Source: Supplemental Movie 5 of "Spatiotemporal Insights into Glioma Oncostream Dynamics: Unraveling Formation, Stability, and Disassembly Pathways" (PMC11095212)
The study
The authors culture mouse glioma cells on coated glass and film how they move and arrange themselves, with and without drugs. They are interested in "oncostreams", their name for bundles of aligned, spindle-like cells found in gliomas.

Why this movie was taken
It tests cell adhesion through the integrin α2β1. The cells are GFP+ NPA glioma cells (NRAS-G12V, p53 knockdown, ATRX knockdown) from a genetically engineered mouse tumour, plated on laminin-coated glass-bottom dishes. The integrin antagonist TC-I-15 (5 µM, a dose chosen to avoid killing cells) was added 6 h after seeding. Green is GFP in the tumour cells; there is no other marker. Single panel, laser scanning confocal, 20X lens, field about 425 × 425 µm (0.415 µm per pixel). Images were taken every 5 min; the paper gives the recording as 20 h (232 frames at that interval would be slightly over 19 h). No clock or scale bar is visible in the two frames checked.

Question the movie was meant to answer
How do the cells' shape, movement and arrangement behave over time in the presence of the integrin antagonist?

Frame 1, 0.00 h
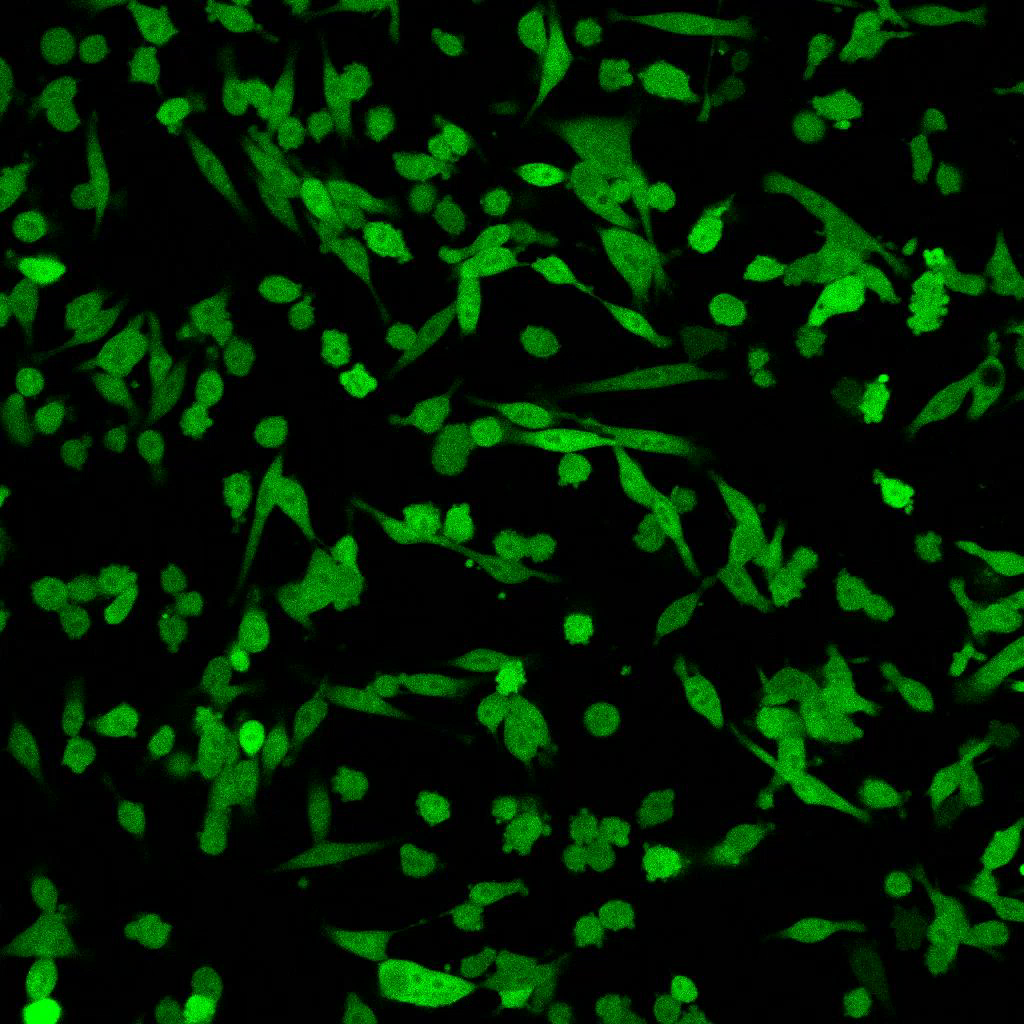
The glioma cells are part-way through gripping the laminin: some have spread and polarised, while many remain compact. GFP fills the cell bodies, so it reports shape and position, but not adhesions, cytoskeleton or integrin activity.

Normally, integrins bind the matrix and link it to actin. Protrusions anchor at the front, myosin pulls the body forward and rear adhesions release. Elongated cells that collide can align, and in gliomas such bundles form oncostreams. TC-I-15 blocks α2β1, best known as a collagen receptor but also able to bind laminin in some cells. It is not fully selective: in other cells it also inhibits α1β1, while leaving α3β1 adhesion to laminin-511 intact [PMC8444087]. α3β1 or α6β1 could therefore compensate, and the test is how far spreading, migration and alignment depend on α2β1 and its close relatives.

Here, spindle cells roughly 40–70 µm long, with tapered processes, and a few broad, fan-shaped cells show that adhesion is working in part of the population. Many others are round, about 13–15 µm across, and several have knobbly surfaces suggesting blebbing, as expected where the contractile cortex is weakly anchored. They may be slow to spread, drug-affected, dividing or dying; one frame cannot separate these. Cells touch in small clumps, and a few spindles lie end to end or side by side, but their axes vary across the field, with no extended stream yet.

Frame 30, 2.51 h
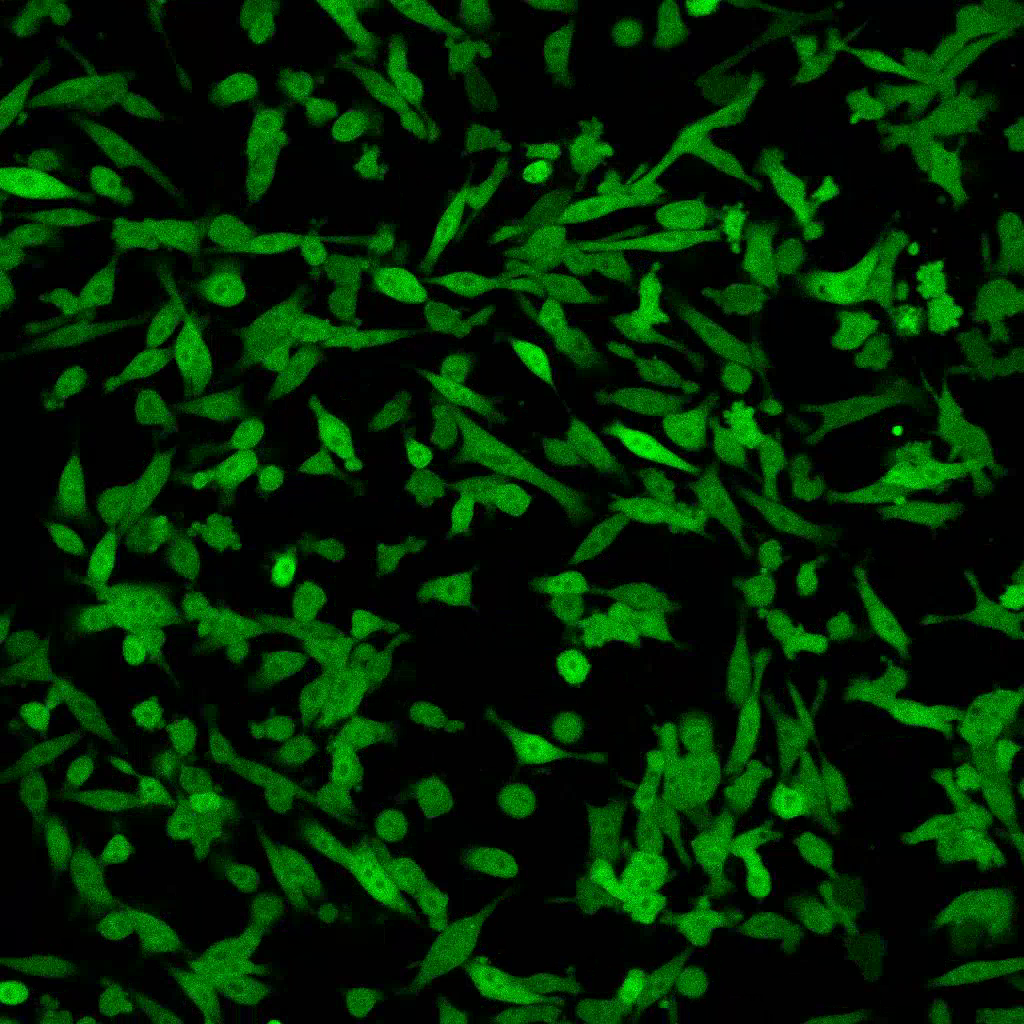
The glioma cells are still completing adhesion and are now crawling actively, so α2β1 antagonism has not stopped them from gripping laminin. Far fewer compact round cells remain and spindle or fan-shaped cells fill much more of the field, with much of this gain within the first hour. This suggests that many of the initially round cells were simply slow to spread. Other laminin receptors, such as α6β1 or α3β1, probably carry the traction, although incomplete block is also possible and there is no untreated control here.

Motility is high: neighbourhoods rearrange within about half an hour, so contacts are short-lived. A small knobbly cluster near the right edge stays put and rounded, marking blebbing cells that are poorly attached or dying.

By 2.5 h, spindles in the upper-middle region lie roughly parallel in small groups, probably aligned by crowding and collision. Their axes shift from one group to the next and earlier groupings dissolved, so this is local, transient order rather than a sustained oncostream.

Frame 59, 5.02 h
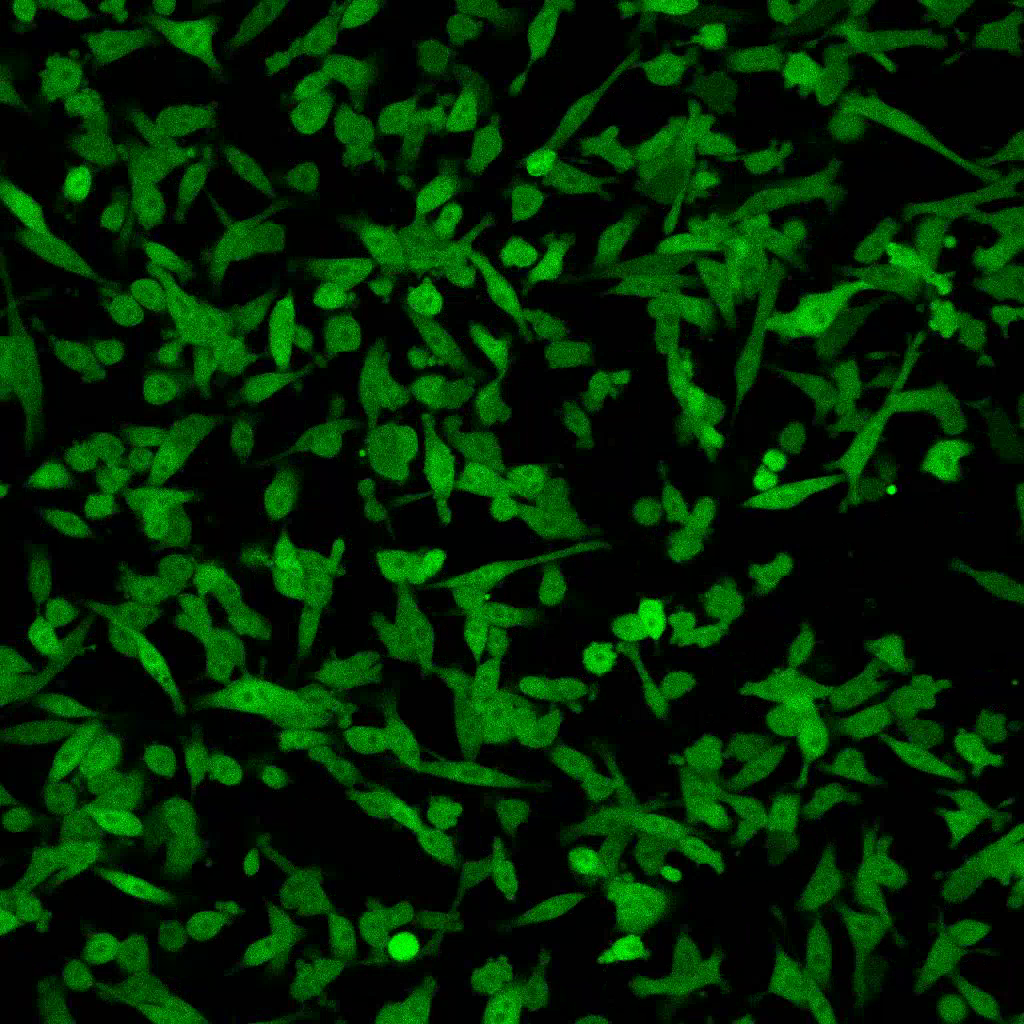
The glioma cells are past their main phase of spreading and are now in steady, largely uncoordinated migration, and at least one divides with the antagonist present. Near the left edge, a GFP-bright spindle rounds up at about 2.9 h, stays round for some 40 min, then splits into two equally bright cells at 3.64–3.72 h; these are flattening and tapering by about 4.6 h. Detaching for mitosis and gripping again therefore do not require α2β1 here, and other laminin receptors probably serve.

Spindles crawl into the central clearing and mostly fill it between about 3.8 and 4.6 h, while another clearing opens to its right and persists, so cells are redistributing rather than simply covering free laminin. Long spindles still sit among many short, oval cells, which may be shortening as rear adhesions release or as they collide, although a drug effect is also possible. One knobbly round cell in the central clearing stays almost fixed for the whole interval, too long for an ordinary mitosis, so it is probably a blebbing, failing cell.

Toward the upper right, a patch of roughly parallel spindles lasts until about 4.6 h, then loosens into mixed orientations. Regional order therefore outlives individual contacts, but neighbour alignment has not stabilised into an oncostream.

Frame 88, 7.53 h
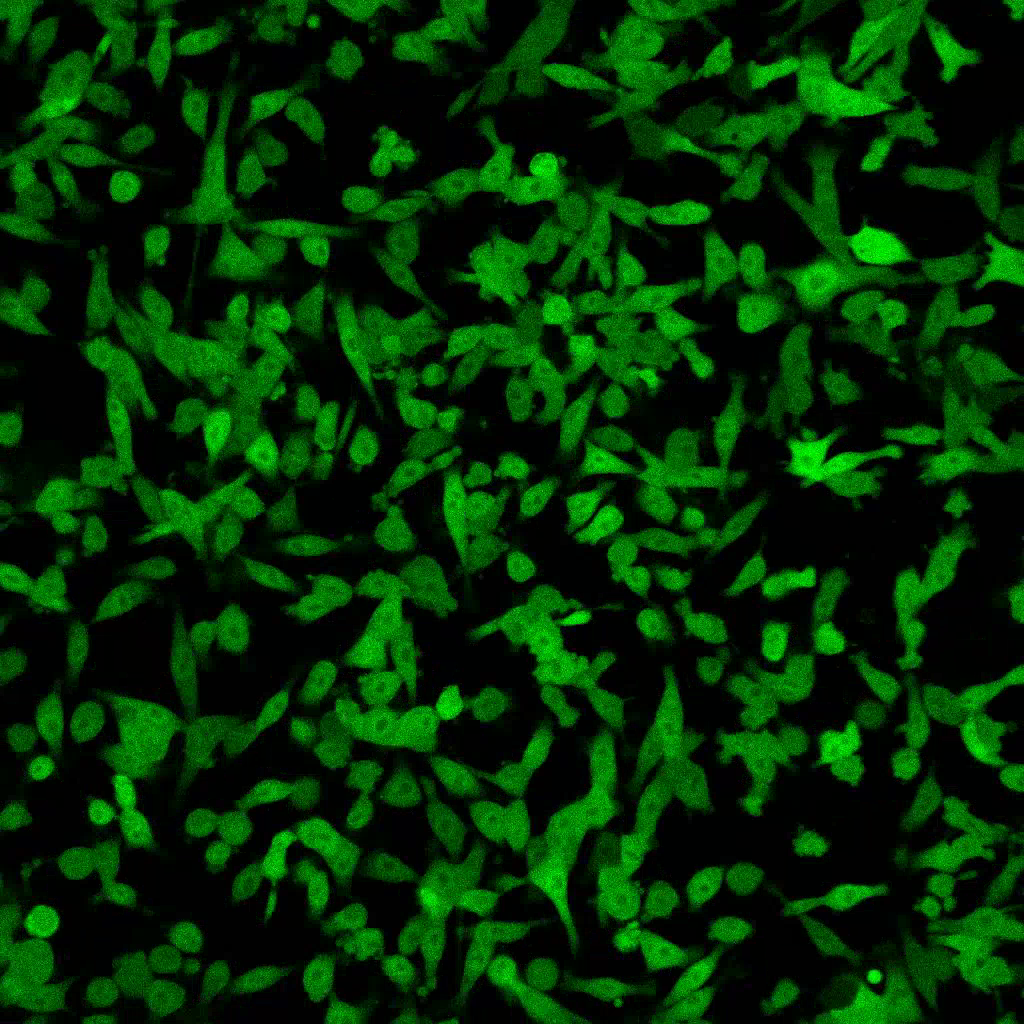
The glioma cells remain in a motile steady state: they keep crawling and changing shape, but the population becomes neither more elongated nor more ordered. The clearing that had persisted right of centre is gradually broken up, mostly after about 6.2 h, as single cells and short spindles enter it. Adhesion turnover therefore continues despite the antagonist, still probably through other laminin receptors.

In the centre, a bright cell draws in to a smooth ball at about 6.15–6.23 h, but flattens again by 6.32 h and crawls off as a single, equally bright cell that is elongated by about 6.8 h. Rounding this brief, with no splitting, is not a division; it fits a cell that contracts, lets go of most of its adhesions and grips again. By contrast, the knobbly cell noted earlier stays within about one cell width until about 7.0 h, then is lost among arriving neighbours. It has gone more than four hours without spreading or dividing, though its fate is unknown.

In the lower middle, a few long spindles now share a steep axis, but short oval cells and differently oriented neighbours surround them. Contact probably aligns cells locally, without stable enough partners to extend an oncostream.

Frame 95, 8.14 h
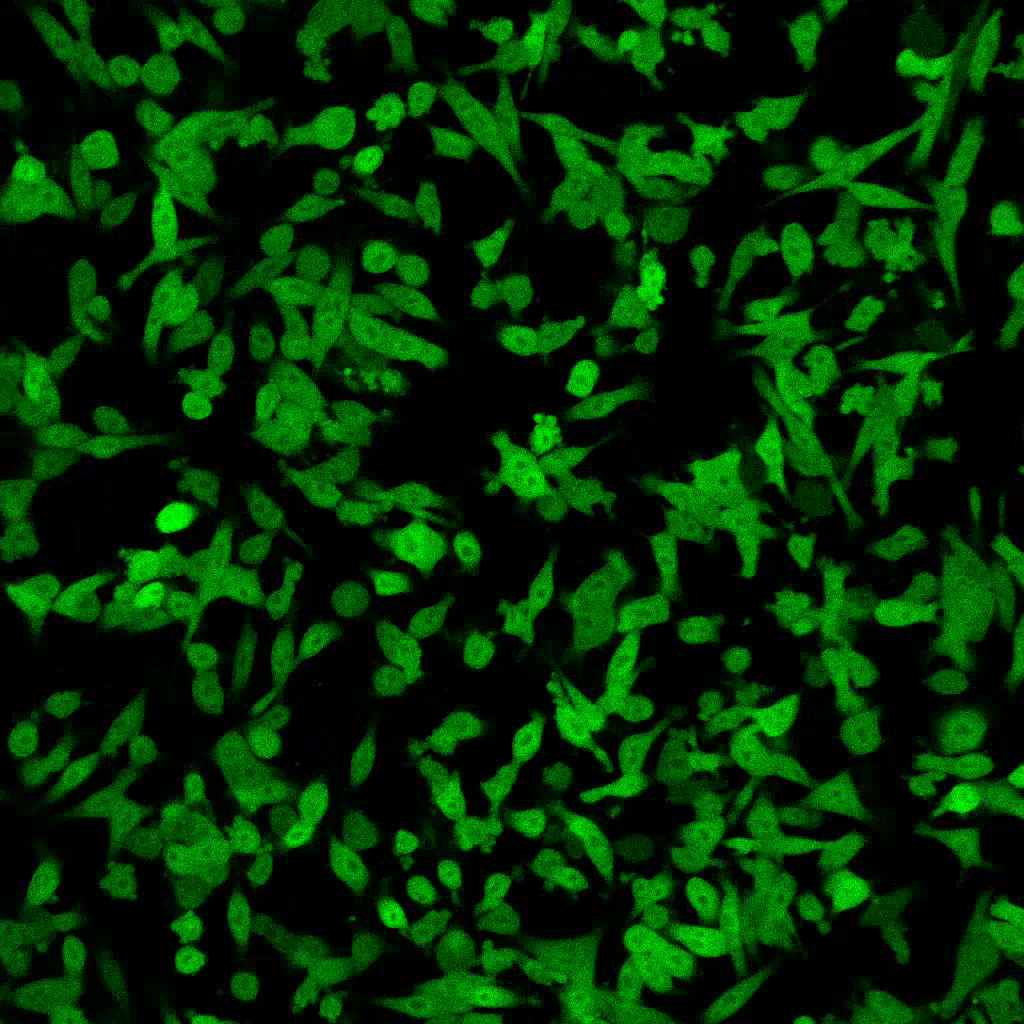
The glioma cells remain in uncoordinated migration, and the apparent wholesale rearrangement at about 8.1 h is the field of view moving, not the cells. Between 8.05 and 8.14 h the whole scene is displaced by about 230 µm, mostly toward the top. In the two-fifths of the field that overlaps, the cells match as closely as in any neighbouring pair of images, so no extra time was lost. The central clearings at 8.14 h are the ones that lay near the bottom at 8.05 h, and bright cells that seem to vanish have left the field; neither shows detachment.

Before the shift, α2β1-antagonised cells still extend, shorten and move past one another, so adhesion turnover continues. Right of centre, a small group becomes lobed and blebbed from about 7.7 h and stays so, suggesting contractile cells with weakly anchored cortex; stress or early death is also possible.

The newly viewed area holds the same mix of spindles, broad and compact cells, so the cells' state does not depend on this particular spot. Several spindles run roughly parallel toward the upper right, but this single view cannot show whether that order lasts.

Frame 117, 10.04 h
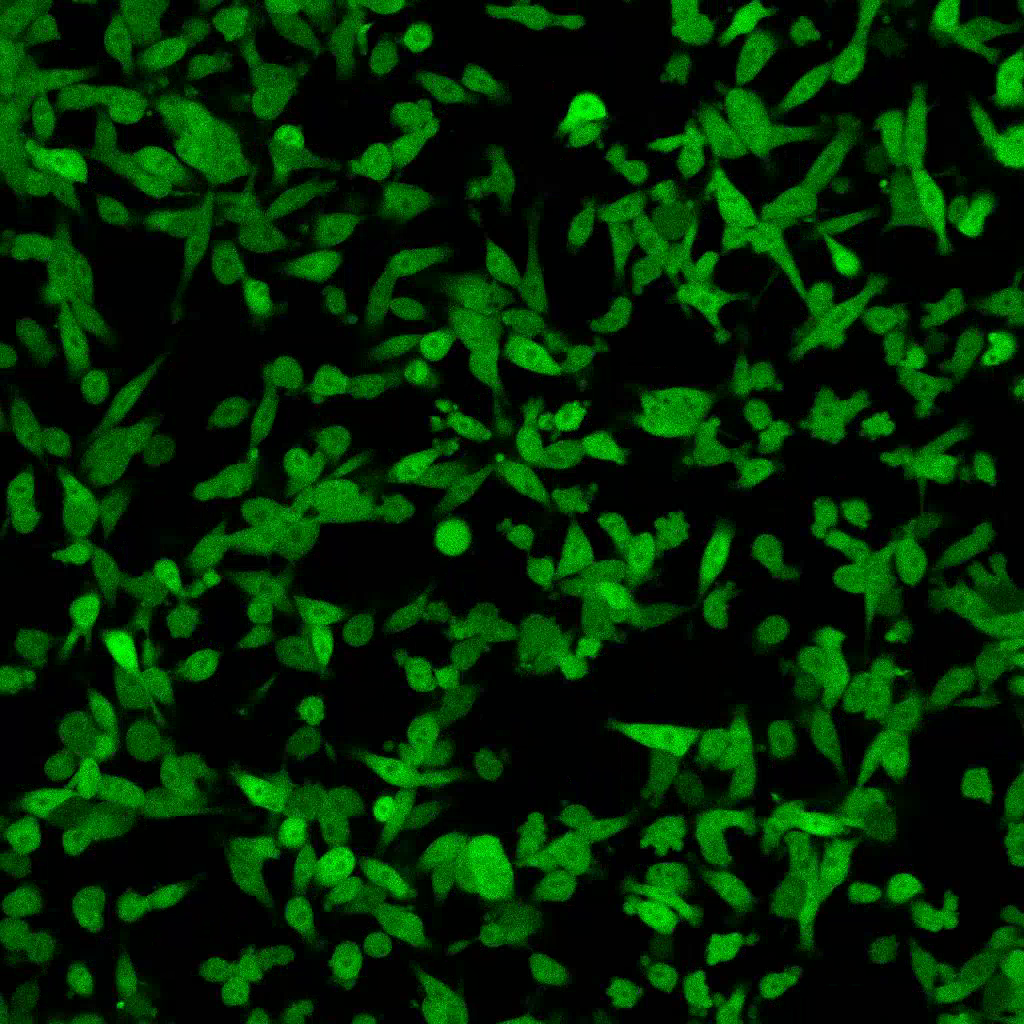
The glioma cells keep remodelling their adhesions and now move at their fastest, a median of about 50 µm/h from 9 h against 35–40 µm/h before, but alignment remains temporary under α2β1 antagonism. Near the lower right, long spindles form a roughly parallel band around 8.7–9.1 h, which gives way to shorter, mixed-axis cells by 9.7–10.0 h. Crowding can apparently align neighbours, but the group does not persist as an oncostream.

Below centre, a large GFP-bright cell draws in from a broad, angular shape near 8.5 h to a rounded oval by about 9.3–9.5 h and stays compact to 10.0 h, moving only about 30 µm. Its edge adhesions have probably released while contraction pulled it together. Beside it, broad cells that had held together until 9.7 h retract or move off, opening a clearing 80–100 µm wide. Many neighbours are now short or lobed, consistent with weak anchorage, although collision, stress or a drug effect cannot be separated.

A blebbed cell or small cluster near the centre stays almost in place throughout, suggesting failing traction or early death. A smooth, bright round cell nearby may be entering mitosis, but its outcome is not yet visible.

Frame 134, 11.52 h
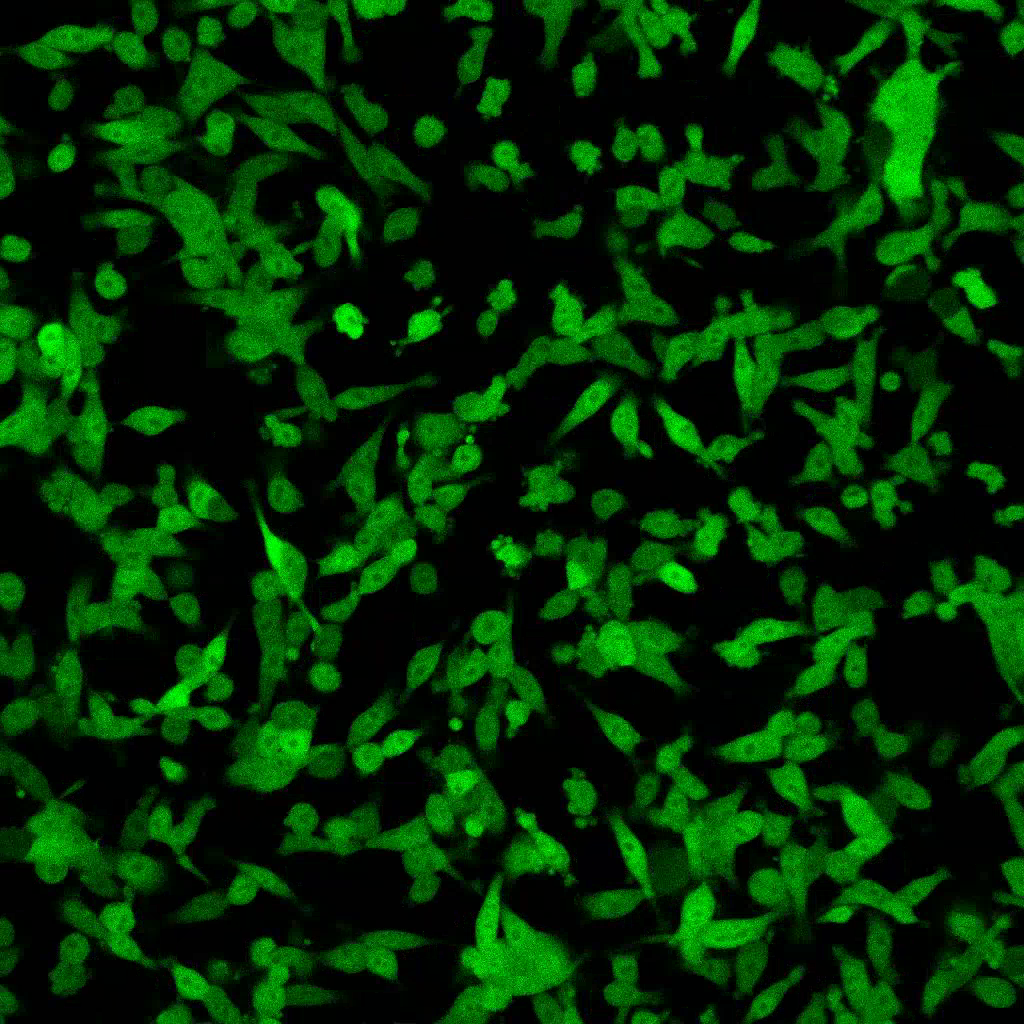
The glioma cells remain vigorously motile, and alignment under α2β1 antagonism still does not last. At about 10.6 h, long spindles run roughly parallel near the centre and lower right; within the next quarter-hour or so shorter, mixed-axis cells replace many of them. The field does not shift here, so this reshuffling is real crawling and shortening.

A giant, GFP-bright cell enters from the upper right and moves about 40 µm in an hour, narrowing from a ragged, broad shape to about 60 µm long. It still grips and pulls, probably through other laminin receptors; its size suggests polyploidy or fusion, but nuclei are unlabelled. Left of centre, a bright cell thins into a spindle about 70 µm long, so polarisation remains possible.

The smooth round cell noted earlier stays round to about 10.2 h, dims at 10.3 h as neighbours touch it, and is gone by 10.4 h. It leaves no recognisable daughters, so mitosis is unproven, and lifting out of the focal plane would explain the dimming as well. Just below centre, a lobed cell holds its place from 11.3 h and becomes beaded by 11.5 h, suggesting blebbing and perhaps apoptosis.

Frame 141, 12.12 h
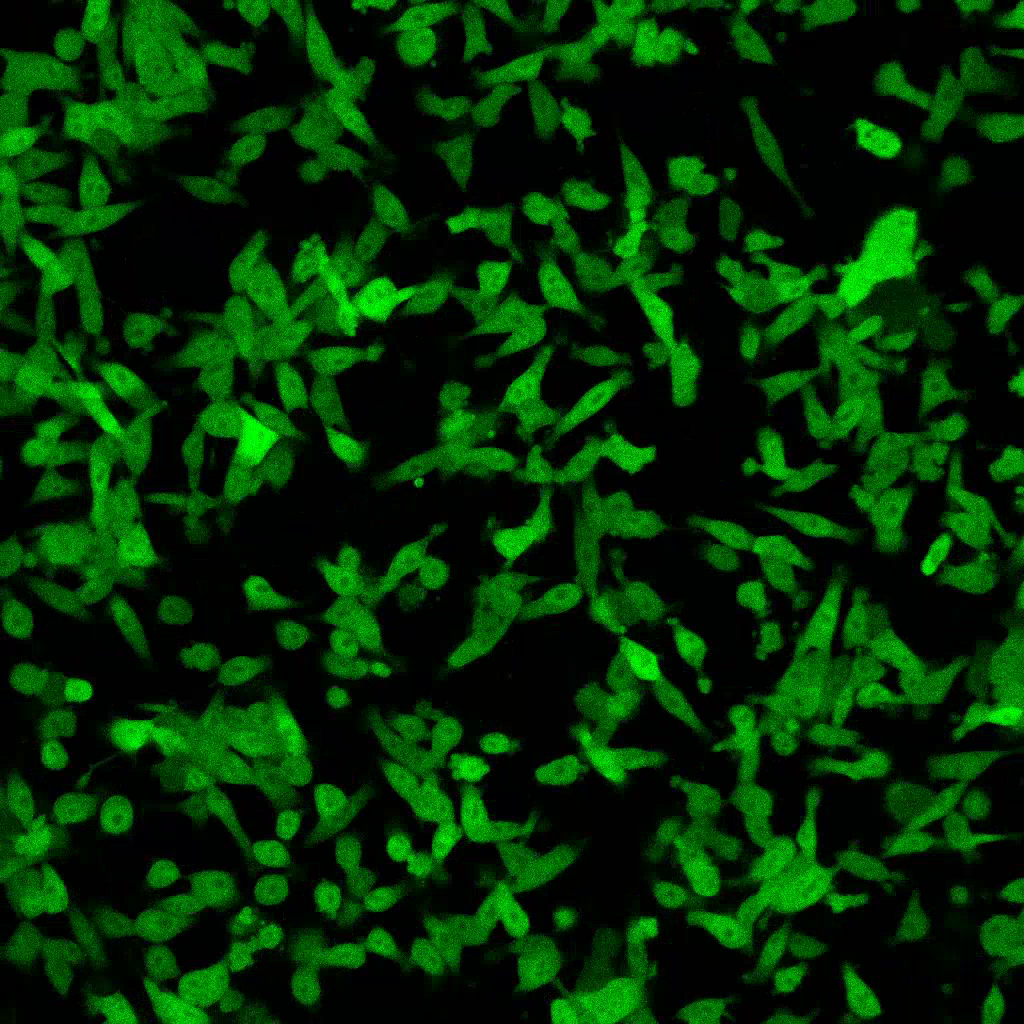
The glioma cells cycle quickly between blebbing, polarised and contracted states, so their weakly anchored shapes can be reversible. Left of centre, a knobbly, compact cell smooths and tapers into a spindle within about 10 min, probably as its cortex recovers and adhesions re-form. The beaded cell just below centre still blebs at 11.77 h. By 11.95 h a smoother cell occupies its place, and a process has extended by 12.12 h. If it is the same cell, my earlier suggestion of apoptosis was wrong.

The bright 70 µm spindle shortens abruptly between 11.69 and 11.77 h, then broadens while moving upward. This fits rear release followed by new spreading. The giant cell also draws in to a rounded mass by 11.69 h, then re-elongates along an oblique axis by 11.95 h. Both can rebuild traction with α2β1 antagonised, probably through other laminin receptors. A few spindles run parallel toward the lower right, but mixed axes elsewhere show that repeated repolarisation has not produced a field-wide stream.

